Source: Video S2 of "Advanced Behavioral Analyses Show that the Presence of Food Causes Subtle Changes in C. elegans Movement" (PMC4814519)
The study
The authors film groups of C. elegans of four strains (wild-type N2 and three npr-1 mutants) on NGM-agar plates with or without a lawn of E. coli (their food), and use tracking software that follows each worm's whole skeleton and outline to measure movement and posture.

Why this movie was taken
It is the example of wild-type (N2) worms on a plate with no lawn; a companion movie shows N2 on a lawn. Synchronous young adults were raised in liquid culture, moved onto agar with a filter (15-30 worms handled per transfer) and filmed at once, with no habituation. Single panel, greyscale, dissecting microscope, no fluorescent marker; worms appear dark on pale agar. Recordings were 60 s at 15 frames per second, field about 10.7 by 8.0 mm. The original scale was 8.37 µm per pixel at 1280 by 960; this file is 640 by 480, so probably about 16.7 µm per pixel. About half its frames are duplicates. No clock or scale bar is visible.

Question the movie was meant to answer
How do wild-type worms move and hold their bodies on agar without food during the first minute after transfer?

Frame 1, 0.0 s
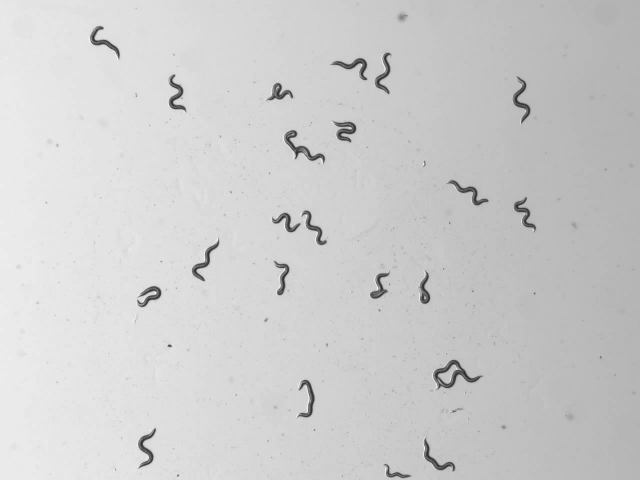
These are about two dozen young adult wild-type *C. elegans*, each crawling on its side on agar, so its dorsal and ventral bends lie in the plane we see. From other work, cholinergic motor neurons contract the body-wall muscle on one side while GABAergic neurons relax the opposite side. Stretch feedback passes each bend along the body, and the bend pushes against the groove the worm presses into the agar. Premotor interneurons select forward or backward crawling, and a deep ventral "omega" bend reorients the animal. Food sensing tunes this circuit: without bacteria, worms usually crawl faster and, soon after removal, reverse and turn often. N2 carries the high-activity NPR-1 receptor, which limits aggregation on food. The movie tests speed and posture without food, although fresh transfer from liquid is itself a disturbance.

The worms already hold varied, strongly bent postures. Many carry S-shaped bends typical of crawling, while others fold into hairpins or small loops, including two neighbours near the centre with one end curled back, probably caught in sharp turns. Most are spread apart; a few touch or overlap, which one frame cannot distinguish from chance encounters. Direction and speed also remain unknown until they move.

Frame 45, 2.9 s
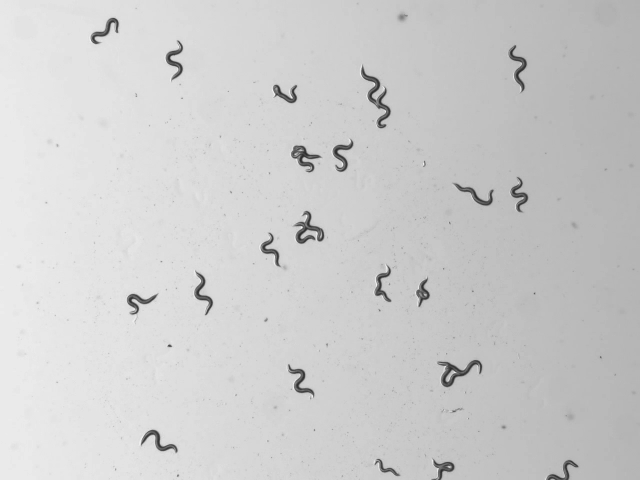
Most worms are now clearly propelling themselves. Bends travel along their bodies in the opposite direction to the crawl, as expected when alternating dorsal and ventral muscle contraction pushes against the agar. Several well-separated worms advance about 0.5 mm, over half a body length, in 2.9 s. That is roughly 170–190 µm/s if the inferred scale is right, and probably forward crawling, although heads are hard to identify.

Others are reshaping more than travelling. The tightly folded worm above the centre opens into an S within about 1.5 s, and the hairpin at the left unfolds more slowly, both consistent with leaving a deep reorienting turn. A worm at the lower edge curls into a loop, probably entering one. Of the two curled neighbours noted earlier, one loosens while the other stays coiled almost in place, so its coil need not be a brief turn.

Two pairs converge and overlap from about 1 s onward. Crossing paths could explain this; these contacts are too brief to show aggregation.

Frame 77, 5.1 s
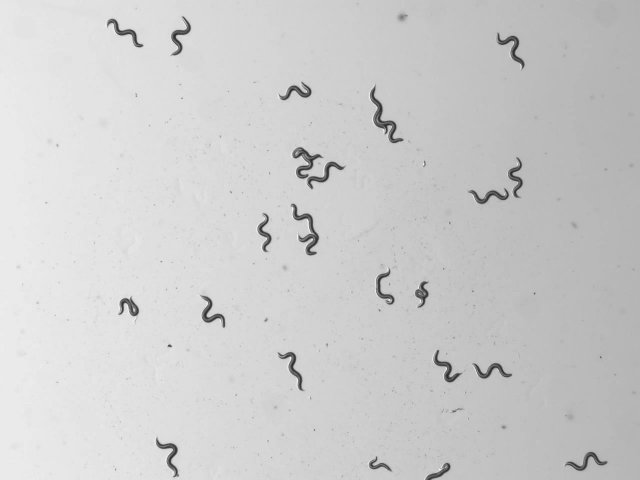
Forward-type crawling continues while several worms finish or start sharp turns. The worm at the far left reverses the slow unfolding noted earlier: one end curls in, its body closes into a tight loop by about 4.0 s, then opens into a hairpin by 5.1 s. This is probably an omega turn, made by strong contraction along one side. The looped worm at the lower edge draws most of its body out through its bend as it leaves the field, with a small loop still at its rear, so its deep bend also works as a turn. The coiled worm right of centre barely changes or travels, so it may be held by something other than a normal turn.

Isolated crawlers keep advancing at roughly 120–190 µm/s at the inferred scale, little changed from before.

Contacts have mixed outcomes. The lower pair separates by 4.7 s, supporting a chance crossing, but a tangle near the centre persists and a third worm crawls up to touch it. The upper pair slide closely alongside each other; surface-film adhesion might prolong such contacts without any social attraction.

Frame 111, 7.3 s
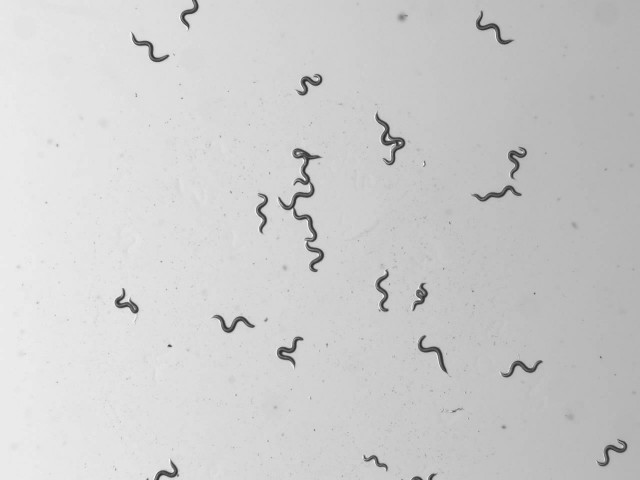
Most free worms are still crawling steadily, and one makes the clearest sharp turn so far. In the worm below the centre, the leading end hooks back from about 5.8 s, then emerges in a new direction while the rest of the body is drawn through the bend, leaving a hairpin at 7.3 s. Deep one-sided muscle contraction passing backward probably does this, as in an omega turn. The neighbouring C-shaped worm regains an S with almost no travel, so a body wave need not mean progress.

Isolated crawlers cover roughly 135–220 µm/s at the inferred scale, at most slightly faster than before. The far-left worm swings its free end from side to side while its rear stays folded, moving only about 35 µm/s, so its omega turn is slow and still under way.

In the centre, the worm that joined the tangle crawls on and touches another, briefly linking a chain, while the lowest member slides nearly free. The tangle's loop and the isolated coil stay put. This mixture fits passing collisions plus a few stuck animals better than active aggregation.

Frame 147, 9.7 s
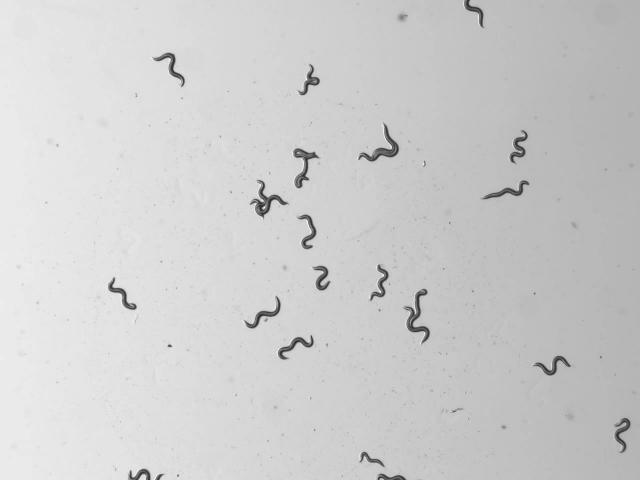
The central chain breaks apart as its members crawl on, supporting collision over stable aggregation. Its lowest worm leaves, and another slides off toward its left-hand neighbour, touches it by 8.1 s and becomes entangled over the next 1.5 s. Touch, surface-film adhesion or social attraction could each prolong that contact. The upper pair now lie flank to flank around a shared bend, probably because capillary forces align them.

The coiled worm right of centre begins unwinding by 8.5 s, before an approaching worm visibly touches it. Its own muscles therefore probably released the coil, so my suggestion that it was stuck looks too strong. The hairpin worm below the centre opens by 8.1 s, then almost stops, suggesting a pause after its turn. The far-left worm draws its body forward until only a small rear hook remains, as expected late in a slow omega turn.

Three isolated crawlers advance at about 190–230 µm/s at the inferred scale, while most others make 40–160 µm/s. Crawling thus remains vigorous in some worms, while turning, pausing and contact keep others local.

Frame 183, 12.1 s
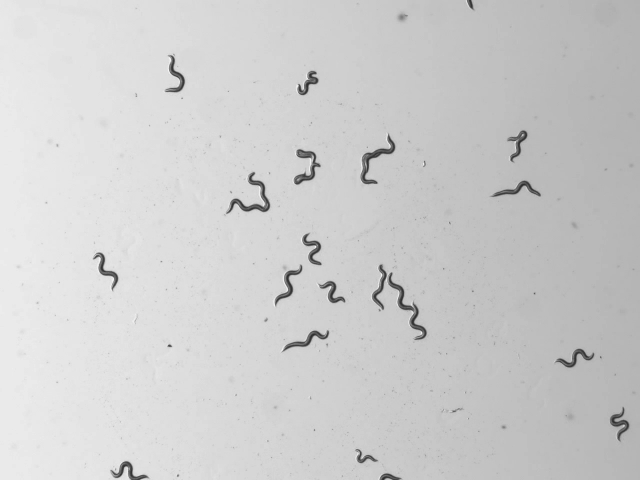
Propulsive force is now pulling several contacts apart. The left-hand entangled pair slide out of their overlap until they touch mainly at one end by 11.3 s. In the lower right pair, one worm slides off its partner, and by 12.1 s the two lie nearly in single file. The upper pair also shift lengthwise but remain side by side, probably still held by capillary forces. In the central pair, the lower worm draws one end away by 10.9 s and touches its neighbour again by 11.7 s. Contacts this easily broken and remade argue against stable clumping, without excluding brief attraction.

The far-left worm loses its last rear hook by about 10.9 s and crawls off at roughly 210 µm/s at the inferred scale, completing a turn that lasted several seconds. The former hairpin worm below the centre also resumes crawling, supporting a brief pause after its turn. At the right, one worm curls its end back across its body from about 10.9 s, probably starting a deep one-sided turn. The fastest free crawler makes about 270 µm/s and most others 30–165 µm/s, so speed varies widely between individuals.

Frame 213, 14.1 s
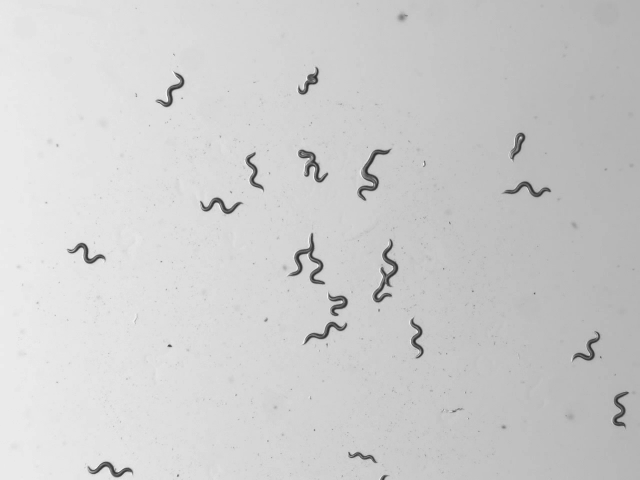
The left-hand pair crawl free of each other: they touch only at one end at 12.8 s, part by 13.1 s, then leave in different directions at roughly 170–265 µm/s at the inferred scale. The lower right single file also splits. Its lower worm crawls away while the upper, at roughly 170 µm/s, crosses its left-hand neighbour by 12.5 s. The crossed worm hooks its far end back from about 13.5 s. Touch could have triggered this bend, but one event cannot separate that from a spontaneous turn. New contacts thus form along crawling paths as others break, again favouring collision.

At the right, the curled worm closes into a narrow hairpin with its end sliding along its own flank, strengthening the omega-turn reading, though it has not yet emerged. A worm below the centre also folds sharply from 12.8 s, and its leading end exits in a new direction by 14.1 s. The upper pair slide but stay attached, while the leftmost worm keeps travelling at about 210 µm/s.

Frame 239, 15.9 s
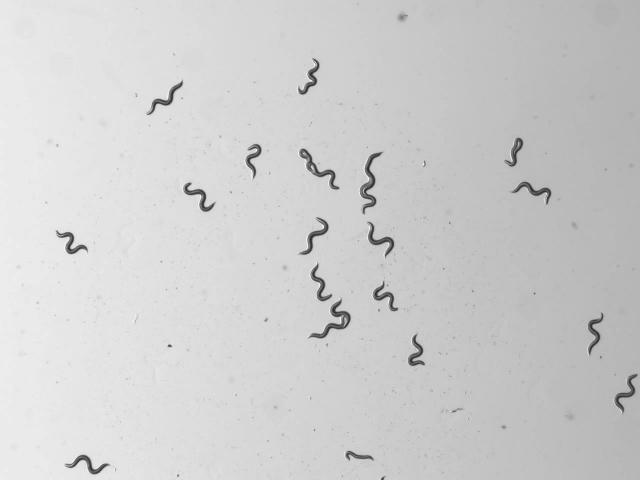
Crawling keeps breaking some contacts and making others. The central pair crawl apart in opposite directions, losing contact by about 15.6 s. To their right, the crossing worm advances and clears its neighbour by about 15.0 s, while that neighbour's hooked bend relaxes into an S, so its hook was brief. Meanwhile, the worm below the centre that had just folded drives into the worm beneath it. They touch by 15.0 s and overlap by 15.3 s, showing how a reorienting turn can itself cause a collision.

The uppermost worm unwinds its mid-body loop, opening into an S by 15.9 s. The right-hand hairpin barely travels and keeps its loop, so its omega turn is slow or held. The two tangles above the centre lengthen as their lower worms slide out, but both still touch.

The faster free crawlers make roughly 170–220 µm/s at the inferred scale, and others about 50–160 µm/s, so propulsion has not clearly changed.

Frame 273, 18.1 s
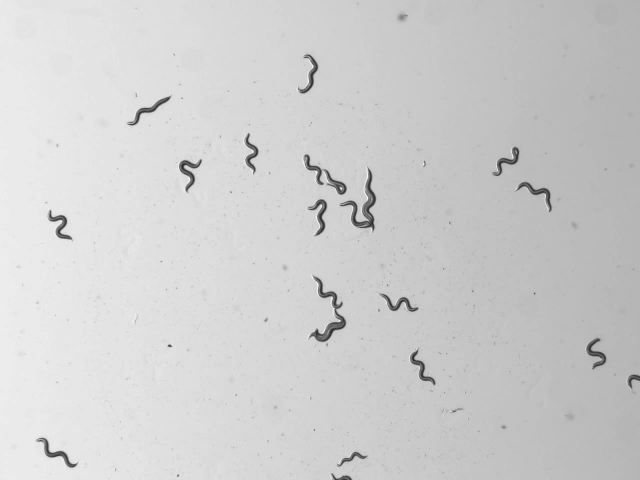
The right-hand worm finally leaves its hairpin: its free end crawls off and draws the body around the bend, leaving only a small rear curl at 18.1 s. This supports a slow reorienting turn rather than a held posture. The uppermost worm relaxes further into a shallow C but hardly travels, so its bends are not yet producing thrust. The far-right worm makes the clearest reversal so far: after crawling with one end in front, from about 16 s it backs up by nearly 0.4 mm in 2 s, so premotor circuits have probably switched it to backward crawling.

In the left tangle above the centre, the lower worm slides out from about 17.0 s, and by 18.1 s the two are nearly end to end. Its leading end folds into a narrow hairpin as it leaves. Meanwhile the pair to the right advances into a worm crawling up from below; they touch by about 16.6 s, and that worm passes beneath their ends, making a trio. The newly collided pair below the centre lie flank to flank, probably aligned by surface-film forces, as a third worm reaches them.

The faster free worms make roughly 115–250 µm/s at the inferred scale; others 30–90 µm/s.

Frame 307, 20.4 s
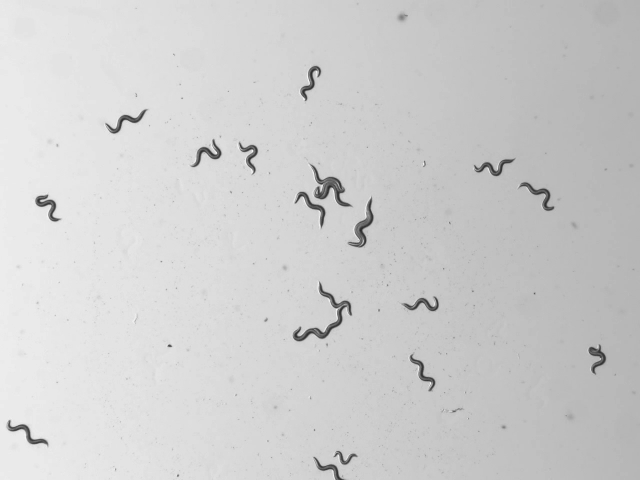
Crawling transfers one worm directly between two contact groups. The worm that had passed beneath the right-hand pair above the centre crawls on, reaches the hairpin worm to its left by about 18.9 s and clears the pair by 19.7 s. It then becomes part of the left tangle, while the pair stay flank to flank. This exchange along a crawling path again favours collision, though attraction to the neighbour is not excluded. Below the centre, the overlapping pair slide lengthwise into a chain, so propulsion is probably overcoming the adhesion.

The right-hand worm loses its last rear curl and crawls off with regular bends, completing its turn. The uppermost worm regains an S and travels slowly, at roughly 50 µm/s. The far-right worm that had been reversing curls its formerly leading end into a loop by 18.9 s and lays it across its body by 20.4 s. A reversal followed by a deep bend at the head end is how omega turns start in other work [PMC5030097], so this is probably one.

The faster free crawlers still make about 160–260 µm/s at the inferred scale, while a few barely advance.

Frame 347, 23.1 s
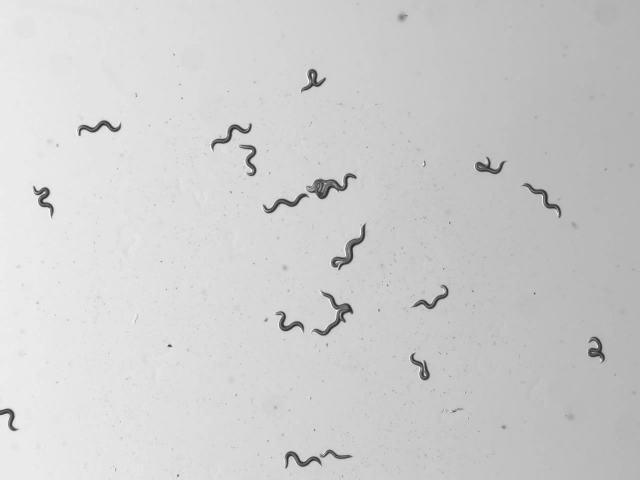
Turning now dominates among the isolated worms. Three start deep one-sided bends: the uppermost and the right-hand upper worm each close a loop by about 21.7 s, and the worm at lower right of centre backs up slightly near 20.5–21 s, then folds its front end into a hairpin. The far-right worm's loop shifts toward its other end, as expected when the body is drawn through an omega turn. None touches a neighbour, so contact is not needed to trigger these turns. They fit the frequent reorientation known soon after food removal, though transfer disturbance could contribute.

The flank-to-flank pair above the centre travel together at roughly 170 µm/s at the inferred scale, with their bends matched. In other work, such matching arises from neighbours blocking out-of-phase bends, so it need not be social.

Contacts keep turning over: the chain below the centre loses its left-hand worm by 22.6 s, and the left tangle's outer worm slides out to end-to-end contact, leaving a compact coil. Only two free crawlers still make 170–190 µm/s; the other isolated worms make 70 µm/s or less, because so many are turning or pausing.

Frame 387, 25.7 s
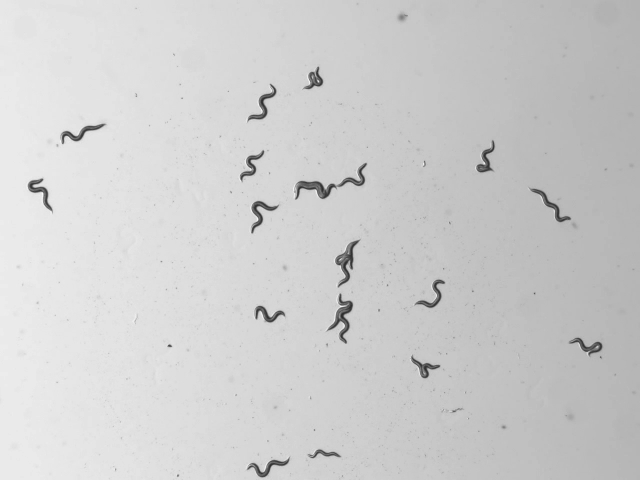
The turns that began among isolated worms are now moving toward their exits. The far-right worm drives one end out of its loop from about 24.4 s and draws the rest of its body through. The right-hand upper worm's free end extends away as its loop shrinks, and the hairpin worm at lower right of centre pushes one end out sideways, not yet clear. All three fit omega turns lasting several seconds. The uppermost worm instead tightens its coil, so its turn is slow or held.

The aligned pair above the centre lose their matched bends as their leading ends turn back: one curls under the pair from about 23.5 s and drives downward, and a second end emerges at the side from about 24.8 s. A sharp turn can thus end mechanical alignment, although their rear halves stay together. The left tangle sheds its outer worm by 23.9 s and its compact coil opens into what looks like two worms side by side, so that coil was probably not one animal.

The fastest free crawler reaches about 280 µm/s at the inferred scale; others make 50–230 µm/s.

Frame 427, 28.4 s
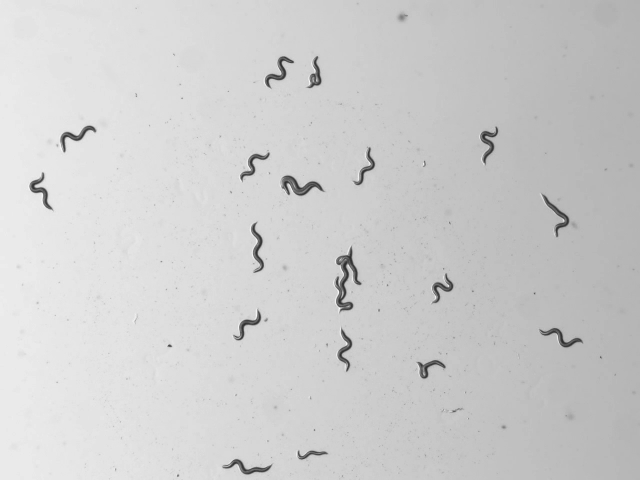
Several of the turns under way now end, and crawling resumes. The right-hand upper worm's loop opens by about 26.6 s, then its body returns to alternating bends. The far-right worm is free of its loop by about 27 s and leaves at roughly 175 µm/s at the inferred scale. The uppermost worm stays coiled but begins extending one end, and the hairpin worm keeps its fold. The upper-left worm stops crawling forward at about 27.6 s and backs up by roughly 0.2 mm, a short reversal made without contact. A formerly straight crawler at the right hooks its leading end without touching a neighbour, probably another deep one-sided contraction.

Contacts are again exchanged. The lower central pair meets the group above by about 26.6 s, forming a chain; by 27.9 s the lowest worm has crawled out, while its partner stays entangled above. Above the centre, a third worm detaches, and the remaining two match their bends and move slowly together, consistent with mechanical coupling.

Free crawlers make roughly 110–230 µm/s, although several barely advance, so pausing still contributes to the variation.

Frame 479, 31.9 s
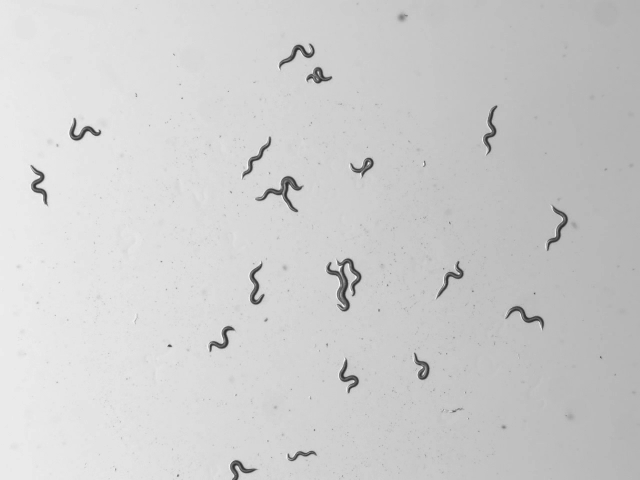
Some worms start new turns while most free ones keep crawling. The isolated worm right of the upper centre hooks one end by 29.0 s, closes a loop by 29.5 s and stays looped, probably an omega turn begun without contact. The hairpin worm at lower right of centre tightens, then extends one end by 31.9 s, so its long turn may be nearing its exit. The uppermost worm recoils before both ends emerge, suggesting its earlier extension was not an exit. The right-hand worm's hook became ordinary crawling bends, so I no longer read it as the start of a deep turn.

Above the centre, the matched pair splay their lower ends apart while staying joined around one bend, as if separate body waves are peeling them apart against adhesion. The central group rearranges but stays in contact, its longest hold lately, so some attraction remains possible.

Steady crawlers make roughly 120–200 µm/s at the inferred scale; others barely advance.

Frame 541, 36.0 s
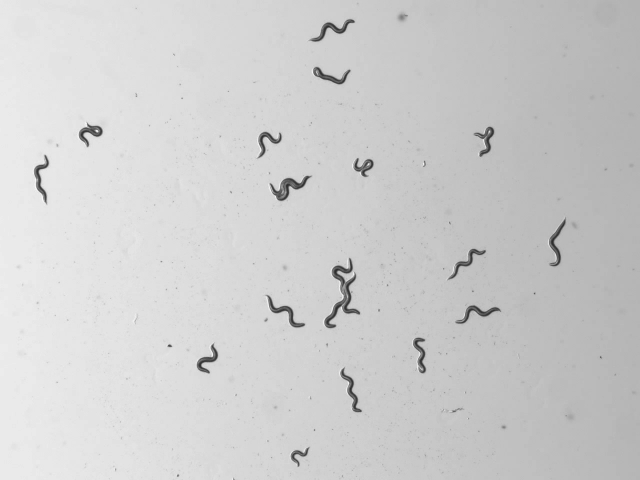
Turn exits and new turns balance again among the isolated worms. The hairpin worm at lower right of centre extends from about 33.3 s, and by 36.0 s it has an S-shaped body with only a small curl at one end. The uppermost coiled worm lengthens one end and keeps a small loop at the other, so its long turn now seems close to its exit. The right-hand upper worm backs up briefly near 32.5–33.6 s, then hooks its formerly leading end and closes a loop by about 34.9 s, a reversal-then-bend sequence that fits an omega turn. The upper-left worm also closes a loop by about 34.3 s, but at its trailing end, so this need not be an ordinary head-led omega turn. Neither touches a neighbour. The worm right of upper centre has stayed looped for over 6 s, so its turn is slow or held.

Above the centre, the splayed end folds back by 33.3 s and the pair realign flank to flank, so I was wrong to suggest they were peeling apart. The central worms slide lengthwise and free their upper ends, yet remain joined; adhesion could explain this, but attraction is not excluded.

Steady crawlers make roughly 90–200 µm/s at the inferred scale; others barely advance.

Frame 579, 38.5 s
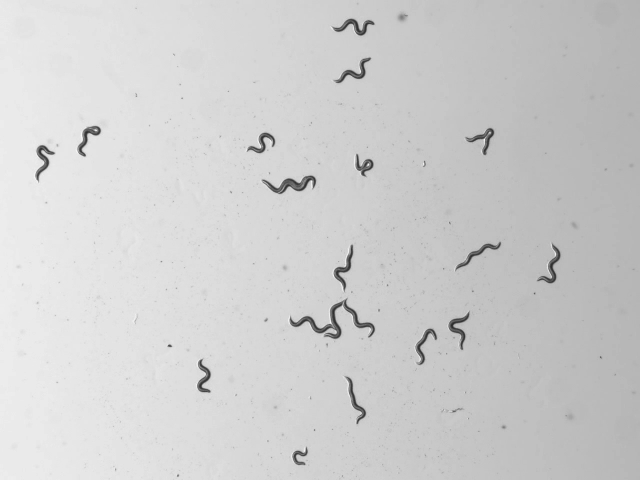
Propulsion finally dissolves the central group, whose long hold had left attraction open. The upper worm crawls up while the other two slide down; they are joined only by their ends at 37.3–37.7 s and separated by 38.5 s. The lower two spread apart until only their tips meet, so adhesion or brief attraction yields to crawling force. Meanwhile the crawler from the left, at about 200 µm/s at the inferred scale, touches the left-hand one by 38.1 s, another contact made along a crawling path. The pair above the centre slide lengthwise, lose their folded bend and recover matched undulations.

The uppermost coiled worm opens by about 36.9 s and crawls off at roughly 170 µm/s, and the former hairpin worm is nearly free of its last curl, so both long turns end. The worm left of the matched pair backs up by about 0.2 mm from 37.2 to 38.4 s, a reversal without contact. The upper-left worm's rear loop shrinks, while two other looped worms hold theirs, one now for about 9 s. A crawler beside the former hairpin worm hooks its leading end back without contact, probably a new reorienting bend.

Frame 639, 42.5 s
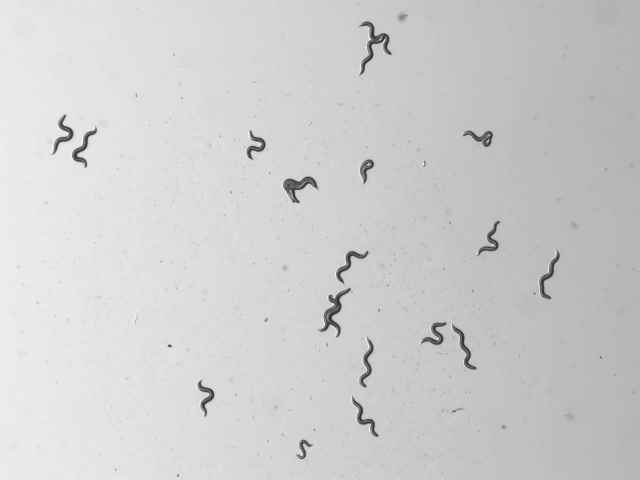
Crawling paths keep making and breaking contacts. The right-hand member of the central group parts by 39.2 s and leaves at about 190 µm/s at the inferred scale, while the crawler from the left slides along its new neighbour until their bends partly match, probably aligned by surface-film forces. At the top, two approaching crawlers meet by about 40.5 s and cross. The upper-left worm opens its rear loop by about 41.2 s, after holding it for about 7 s, and crawls closely past the far-left worm.

The matched pair above the centre fold together from about 39.9 s and extend their ends in a new direction, so mechanical coupling can persist through a sharp bend. The two looped worms still hold, one now for about 13 s, unusually long for an omega turn.

The crawler beside the former hairpin worm draws its body through its hook and by about 41 s heads off in a new direction, so that bend was a completed reorientation. The former hairpin worm itself now curls its leading end beside this neighbour; the two are not visibly touching, so the bend may be spontaneous. Other free worms make roughly 50–140 µm/s, and some barely travel.

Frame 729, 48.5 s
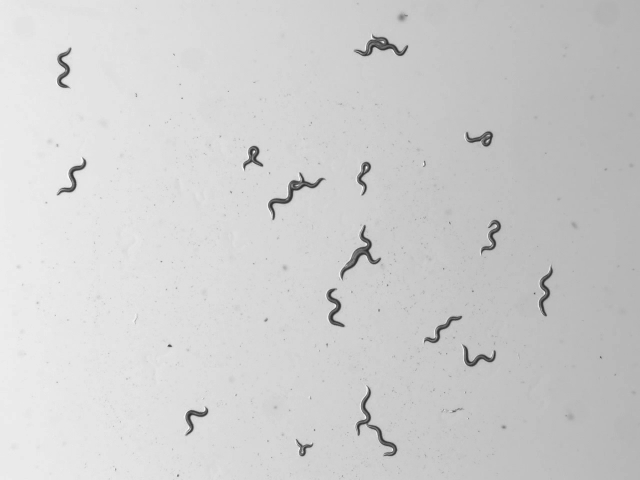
Crawling force again trades partners between contacts. In the centre, the upper worm joins the lower pair in a chain by about 44 s. One of the pair then slides up along it and, by 47.5 s, leaves its former partner behind. The matched pair above the centre slide lengthwise out of alignment after more than 20 s together, and at the bottom a crawler meets the worm below it and lines up end to end with it. The top pair have stayed tangled for about 8 s; adhesion or attraction could prolong both contacts.

The worm left of the matched pair backs up by about 0.25 mm from 42.8 to 44.8 s, then closes a loop by 45.5 s and holds it to 48.5 s, probably an omega turn begun without touch. At lower left, another worm stops and begins backing up from about 47.5 s. The two long-looped worms keep their loops, but their free ends still bend and one lengthens, so neither is paralysed. At lower right, the former hairpin worm briefly touches its neighbour's rear near 45 s and then straightens, so its curl did not become a full turn.

Only the far-left worm still makes about 180 µm/s at the inferred scale; most isolated worms make under 110 µm/s, the slowest interval so far.

